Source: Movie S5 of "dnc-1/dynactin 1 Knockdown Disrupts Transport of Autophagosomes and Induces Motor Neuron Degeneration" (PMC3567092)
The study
The authors use a short hairpin RNA to knock down dnc-1, the worm homolog of dynactin 1 (part of the dynein/dynactin motor complex), only in ventral motor neurons. They examine axonal transport, autophagosomes, neuron shape and locomotion.

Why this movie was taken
It is the control for live imaging of autophagosomes inside the animal; Movie S6 is the dnc-1 knockdown counterpart. The worm is a control(RNAi) animal, in which the acr2 motor neuron promoter drives a control hairpin and GFP (green). Lgg1::DsRed (red), also driven by acr2, labels autophagic membranes; it can be diffuse and forms puncta where autophagosomes form. Worms were anaesthetised with levamisole and filmed in the ventral nerve cord by confocal microscopy (63x). In vivo series were taken at 1 frame/s; whether each movie frame is one acquired frame is not stated. No clock is printed. The red scale bar's label is blurred, probably 10 µm. The bright yellow object at right is not identified.

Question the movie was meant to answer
Do Lgg1::DsRed puncta move in control motor neurons, and if so how far, how fast and in which direction?

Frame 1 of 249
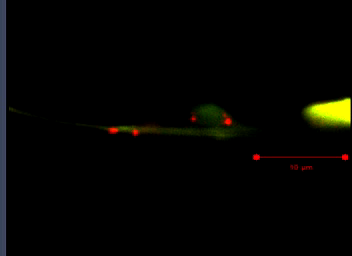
Ventral motor neurons keep their cell bodies along the nerve cord and send thin processes through it, so membrane cargo made far from the soma must travel on microtubules. Autophagosomes are one such cargo. Lgg1, the worm Atg8 homolog, is attached to the forming membrane, so Lgg1::DsRed condenses from a diffuse pool into puncta. In cultured mammalian neurons, many autophagosomes form in the distal axon and are carried to the soma by dynein with dynactin, meeting lysosomes there or on the way (PMC5385568, PMC5235353). This control neuron should have that motor intact, and the movie asks whether its puncta move, how far, how fast and which way.

At the start, GFP fills a soma roughly 4–5 µm wide and the cord process beneath it. Lgg1::DsRed is already condensed: two puncta sit about 2.5 µm apart in the process, some 6 and 9 µm from the near edge of the soma, and others lie at opposite edges of the cell body, probably in the thin cytoplasm around the nucleus. Weaker Lgg1::DsRed in the process is probably the unassembled pool. Each punctum could be one autophagosome, a cluster or an autolysosome. A single frame shows no motion. Cord processes run bundled, so this one may not belong to this soma, and even if it does, motion toward the soma need not mean dynein: the dendrite of the worm motor neuron DA9 has mostly minus-end-out microtubules, which would let dynein pull outward (PMC3591006).

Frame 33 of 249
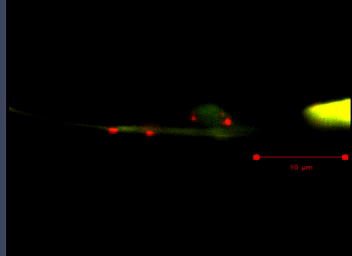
The process is moving at least one Lgg1::DsRed punctum toward the nearby soma, in bursts. The nearer punctum makes a net advance of about 1.5 µm: an early step of roughly 0.6 µm, a partial reversal, slow creep, then another 0.8 µm or so over the last five frames. Each acquired picture is held for about two movie frames, so at one picture per second that would be about 0.1 µm/s net and 0.3 µm/s in the final run. The farther punctum shuttles instead: it drifts up to about 0.5 µm away, snaps back past its start, moves away once more and ends where it began, so their separation grows from about 2.5 to 4 µm.

The soma outline and its two brighter puncta stay put, so worm movement cannot explain this. Runs broken by reversals suggest cargo changing its engagement with microtubules, probably dynein/dynactin competing with kinesin; short tethered excursions could explain the farther punctum. The still soma puncta may be anchored or already delivered. Retrograde direction remains provisional.

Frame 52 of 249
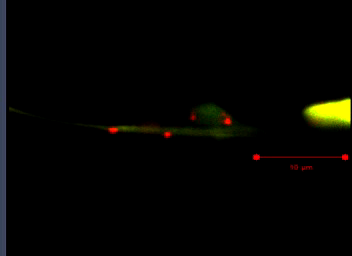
The control process carries the same Lgg1::DsRed punctum toward the soma in one sustained run, then the punctum stalls. It covers almost 2 µm by about frame 46 without a visible reversal, slowing from roughly 0.2 to 0.12 µm per frame, and then barely advances. Including the burst that ended the last interval, the run spans about 2.7 µm. Such persistence in one direction fits motor-driven transport, probably by dynein/dynactin; diffusion would rarely produce it. The stall could reflect motor detachment, opposing kinesin or a local obstacle.

The farther punctum stays put, and the gap widens to about 6 µm, so neighbouring autophagic membranes are moved independently; that one may be tethered or lack engaged motors. A diffuse Lgg1::DsRed patch remains where the moving punctum had been, so it is a separate pool or an out-of-focus structure. Because the punctum travels along the edge of the GFP-filled process, it could occupy a bundled neighbouring neurite, leaving retrograde polarity unproven.

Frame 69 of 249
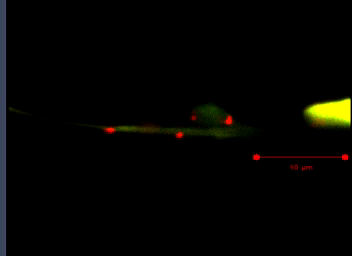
The Lgg1::DsRed punctum in the process re-engages transport, runs again toward the soma, then parks. It covers about 1.3 µm by frame 58, roughly 0.2 µm per frame as in its fastest earlier runs, then holds still through frame 69. The previous stall was therefore a pause; an obstacle, if there was one, was passable. Similar run speeds separated by stops fit a motor team, probably dynein/dynactin, that repeatedly disengages or is opposed. Net advance since the start is now about 5 µm, leaving the punctum within about 1.5 µm of the near edge of the soma.

The farther punctum stays put until the last few frames, then shifts about 0.3 µm away, no more than its earlier reversible excursion.

Inside the soma, a weak punctum closes on its bright neighbour by frame 58, and they remain joined as one elongated body. This could be docking, fusion or overlap in depth, and it shows that not all somatic autophagic membranes are anchored.

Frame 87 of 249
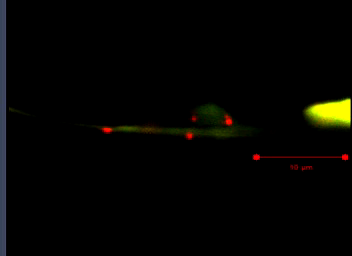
The process resumes carrying its Lgg1::DsRed punctum toward the soma. The pause lasts until about frame 75, then the punctum covers roughly 1 µm, fastest near frames 78–81 at about 0.17 µm per frame, and slows again. Its net advance is now about 6 µm, with no large reversal since the early frames, and it lies level with the near edge of the soma. It remains on the side of the process away from the cell body, so entering the soma or passing beneath it will help test whether this route is truly retrograde.

The farther punctum also moves: about 0.6 µm toward the soma by frame 81, then about 0.8 µm back. It is therefore mobile but makes little net progress, perhaps through opposed motors or a flexible tether. Its reversal while the nearer punctum advances rules out shared tissue drift.

In the soma, the joined body becomes two-lobed again, favouring docking or overlap over completed fusion.

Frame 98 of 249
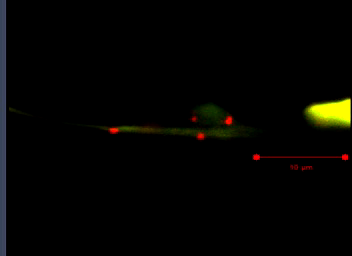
The process now carries its Lgg1::DsRed punctum beneath the soma. After slipping back about 0.15 µm by frame 91, the punctum covers roughly 1.5 µm by frame 98 at about 0.2 µm per frame, matching its earlier fast runs and bringing its net advance to about 7 µm. Recurrence of the same speed after each stop suggests repeated re-engagement of a similar motor set, probably dynein/dynactin. The punctum still hugs the side of the process away from the cell body and shows no turn into it. Continuing past the soma would favour a through-running or neighbouring neurite and weaken the retrograde reading.

The farther punctum also moves toward the soma, about 0.8 µm, most of it in one abrupt step between frames 93 and 94, then holds. It has returned to roughly its frame 81 position, so it shuttles over a limited range, consistent with a tether or opposed motors.

In the soma, the two-lobed body becomes more compact, without clear fusion.

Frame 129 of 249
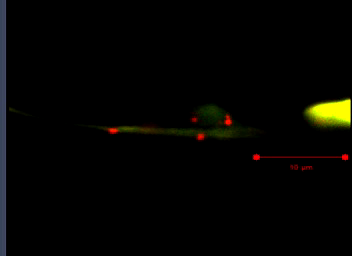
The process now carries its Lgg1::DsRed punctum both ways beneath the soma, ending with no net progress. The punctum runs on about 1.8 µm by frame 108, including a 0.8 µm step between two successive pictures (frames 100–102), its fastest so far. It then turns and travels back about 2.2 µm by frame 123, unevenly: a retreat of roughly 0.7 µm, a pause near frames 112–115, then about 1.4 µm in the next six frames. A 0.35 µm forward move brings it back to its frame 98 position. This is the first large reversal, and its runs and pause resemble the forward travel, so it looks driven rather than diffusive: kinesin may have taken over from dynein, or the cargo may have switched to an oppositely oriented microtubule. The punctum passes the middle of the soma without entering, so arrival beside a cell body is not delivery, and a neighbouring or through-running neurite becomes more likely.

The farther punctum makes only a 0.4 µm excursion away and back.

In the soma, the smaller lobe swings around its bright partner and separates more clearly by frame 129, strengthening docking or overlap over fusion.

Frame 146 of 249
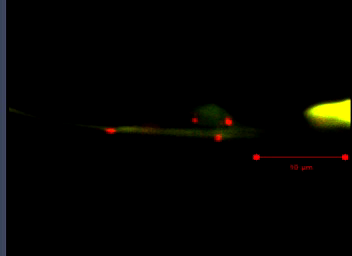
The process carries its Lgg1::DsRed punctum forward again beneath the soma, first creeping and then running. The punctum gains only about 0.4 µm by frame 140, with a small slip on the way, then covers about 1.6 µm by frame 146 at an even 0.27 µm per frame. That is among its fast runs, but slower than its peak just before the reversal. The creep may reflect dynein and kinesin pulling against each other; the abrupt change to a steady run suggests that one side, perhaps dynein, then took over. The punctum regains the point where it turned back at frame 108, about 9 µm from its start, so the long reversal only delayed its progress. It is again past the middle of the soma and still outside it; continuing onward would strengthen the through-running or neighbouring neurite reading.

The farther punctum only jitters by about 0.3 µm, consistent with a tether.

In the soma, the two lobes stay distinct until about frame 143 and look compact at frame 146; earlier compaction reversed, so this is not evidence of fusion.

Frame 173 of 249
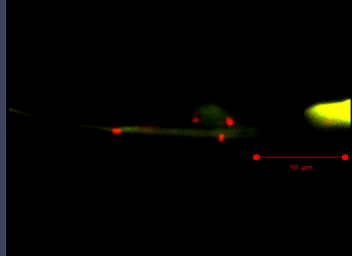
The process stops carrying its Lgg1::DsRed punctum almost as soon as its latest run ends. The punctum gains about 0.2 µm by frame 151, then stays put beneath the soma, with only a slight late creep no larger than the roughly 0.1 µm shift shared by the soma puncta. This pause is close to where it turned back at frame 108, so the site may be a local impediment, such as a microtubule end; in other *C. elegans* motor axons, synaptic vesicle precursors often pause at these ends (PMC7873188). The parked punctum becomes elongated across the process, perhaps by pivoting or being pulled on by opposing motors. It remains outside the soma, so its destination is unresolved.

The farther punctum is now the mover, stepping about 0.5 µm toward the soma between frames 151 and 155, pausing, then adding about 0.3 µm by frame 173. This only returns it roughly to its starting point, fitting confined shuttling. In the soma, the formerly two-lobed body stays compact and no second lobe re-emerges; this leaves fusion possible, though overlap in depth would look the same.

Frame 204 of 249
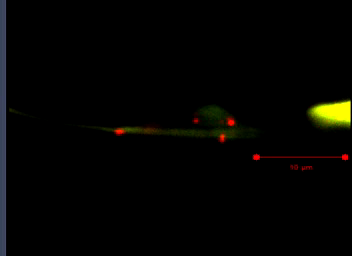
The process moves its Lgg1::DsRed punctum back and forth beneath the soma, ending with no net progress. The punctum holds until frame 178, moves back about 0.7 µm by frame 183, then creeps forward to its parking place by frame 204. The backward shift averages at least 0.13 µm per frame, whereas the return averages only about 0.03. A brief kinesin pull followed by dynein working against resistance could explain this, but so could relaxation of a flexible tether. Returning to the same site strengthens the idea of a local barrier or anchor there, without identifying it. The punctum stays elongated across the process and outside the soma.

The farther punctum is still until about frame 198, then shifts about 0.3 µm toward the soma; the somatic puncta move less than 0.1 µm in that time, so most of this is a small step of its own.

In the soma, faint Lgg1::DsRed persists beside the bright punctum, as before, without brightening steadily; it is not evidence of new autophagosome formation.

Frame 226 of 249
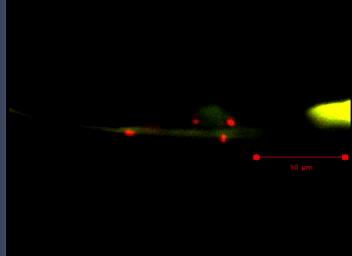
The process now transports its farther Lgg1::DsRed punctum toward the soma, in the clearest directed move this punctum has made. It holds still until about frame 219, creeps roughly 0.2 µm by frame 222, then covers about 0.9 µm in the last four frames. That averages near 0.25 µm per frame, comparable to the nearer punctum's fast runs, so both cargoes probably use similar motors, perhaps dynein/dynactin. The move takes it about 1.8 µm beyond its starting point (1.5 µm once tissue shift is allowed for) and well out of its earlier range. This weakens the idea of a fixed short tether: a tether may have released, or motors that had been opposed or disengaged may now be winning. Another reversal would still favour shuttling.

The nearer punctum stays parked beneath the soma, shifting by no more than about 0.2 µm, and the somatic puncta hold still, so tissue drift cannot explain the run. One membrane travelling while another stalls in the same cord process again points to local or cargo-specific control.

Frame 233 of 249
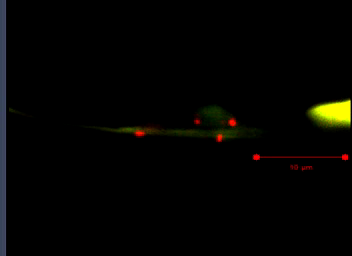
The process finishes its farther Lgg1::DsRed punctum's run toward the soma, then starts pulling the nearer one back. The farther punctum advances another 1.1 µm or so: about 0.6 µm in its first step, then roughly 0.15 µm per frame, stopping by about frame 231. Including the previous burst, the run spans a little over 2 µm without reversal and leaves the punctum nearly 3 µm past its start, further weakening the fixed short-tether idea. Slowing before a stop, as the nearer punctum did earlier, fits motors, probably dynein/dynactin, meeting resistance or disengaging.

The nearer punctum stays almost parked until frame 231, then retreats about 0.4 µm by frame 233, while the somatic puncta shift slightly the other way, so tissue drift cannot explain it. Its parking site is therefore not a permanent trap. Kinesin engagement or tether recoil could each produce the step; continued retreat would favour kinesin.

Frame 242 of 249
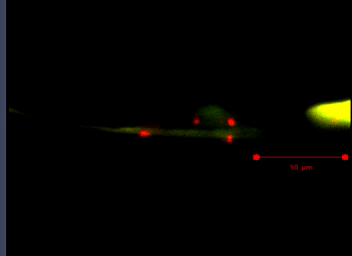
The process now moves both Lgg1::DsRed puncta toward the far side of the soma, and the nearer one escapes its long stall. It recovers the 0.4 µm it had lost by about frame 237, creeps another 0.2 µm by frame 241, then steps about 0.5 µm to its next position, a stride typical of its earlier fast runs. That places it roughly 0.8 µm beyond its parking site, about 10.5 µm from its start. The retreat did not continue, so sustained kinesin transport is not supported; a brief pull or recoil fits better. A creep followed by an ordinary run step suggests that motors, probably dynein/dynactin, re-engaged; a load or tether giving way is possible but not needed.

The punctum lies under the far edge of the soma without turning in, strengthening the through-running or neighbouring neurite reading: this soma does not seem to be its destination.

The farther punctum creeps about 0.5 µm the same way, at only 0.06 µm per frame, so its stop was a pause. The somatic puncta barely shift, excluding drift.

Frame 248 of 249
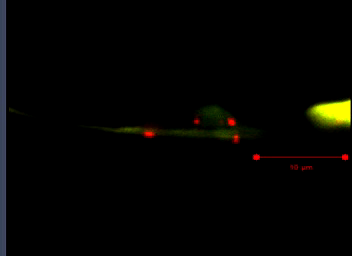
The process keeps transporting both Lgg1::DsRed puncta the same way, taking the nearer one to just beyond the far edge of the soma. That punctum gains about 0.7 µm, at roughly 0.15 µm per frame until frame 246 and then more slowly, so its release from the stall was a lasting one and not a single jump. The farther punctum advances another 0.5 µm, slightly faster than its previous creep, while the somatic puncta stay still, which excludes drift.

Net progress is now about 11 µm for the nearer punctum and nearly 4 µm for the farther, so this control process moves autophagic membranes over long distances, with a shared bias interrupted by stalls and reversals. With each picture held for about two frames, and one picture per second, the nearer one averages only about 0.1 µm/s despite several-fold faster runs.

Passing this soma favours a through-running or neighbouring neurite. Assigning the travel to dynein therefore remains a guess: without the neurite's polarity, the favoured direction could be retrograde or anterograde.

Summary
Motor neurons gather Lgg1 onto autophagic membranes and move these along microtubules, probably using dynein and kinesin. Lgg1::DsRed is already punctate at frame 1, so this movie shows transport, not formation. The process carries its nearer punctum about 5 µm toward the soma by frame 69, in runs separated by pauses. The punctum then passes beneath the soma, reverses about 2.2 µm (frames 108–123), and advances again to about 9 µm by frame 146. It stalls nearby until about frame 236, with a 0.7 µm slip back and slow return, then moves on, ending about 11 µm from its start, just beyond the far edge of the soma.

The farther punctum shuttles over about 1 µm with little net progress until about frame 219, then runs the same way and ends nearly 4 µm from its start. The two puncta often move at different times. The main somatic puncta stay near the edges of the cell body, so tissue drift (up to 0.4 µm overall) explains little of the transport.

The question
The movie answers partly. Puncta do move in this control animal: the nearer one about 11 µm net (compare frames 1, 69, 146 and 248), the farther one nearly 4 µm, mostly in frames 219–248. The 249 frames hold only 120 different pictures, each shown for about two frames. Fast runs cover roughly 0.3–0.6 µm per picture, with one step of 0.8 µm (frames 100–102), but the nearer punctum averages only about 0.1. These are µm/s if pictures were taken at the stated one per second. Both puncta favour the same direction along the cord, with reversals. Whether that is retrograde stays unresolved, because the nearer punctum passes the soma without entering it and the neurite's polarity is unknown. Two puncta in one animal cannot show what is typical, or what dnc-1 does.

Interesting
First, the nearer punctum turns back or stalls repeatedly beneath the soma (frames 108, 146–236). This could mark a microtubule end, a tether or an organelle contact. In other worm motor neurons, synaptic vesicle precursors pause at microtubule ends but probably do not use reversals to get past them (PMC7873188), so an end alone may not explain the turn. I am confident of the recurrence, but not the cause, and one punctum is few. Imaging labelled microtubules and lysosomes with many puncta would test it.

Second, the nearer punctum passes a cell body without delivery, hugging one edge of the process. It probably occupies a through-running or neighbouring neurite; moderate confidence. The motor cannot be read from direction alone: the DA9 motor neuron's dendrite has mostly minus-end-out microtubules and lets dynein gather at its tip (PMC3591006). Single-neuron labelling with a microtubule plus-end marker would identify the neurite and its polarity.

Third, somatic Lgg1::DsRed puncta stay near the edges of the cell body while a small one joins and partly separates from a bright neighbour (frames 58–143). From frame 146 to the end the pair looks like one compact body. This could be docking, late fusion or mere overlap in depth; low confidence. Fast z-stacks with a lysosome marker and a pH-sensitive tandem Lgg1 reporter would distinguish docking, fusion and acidification.

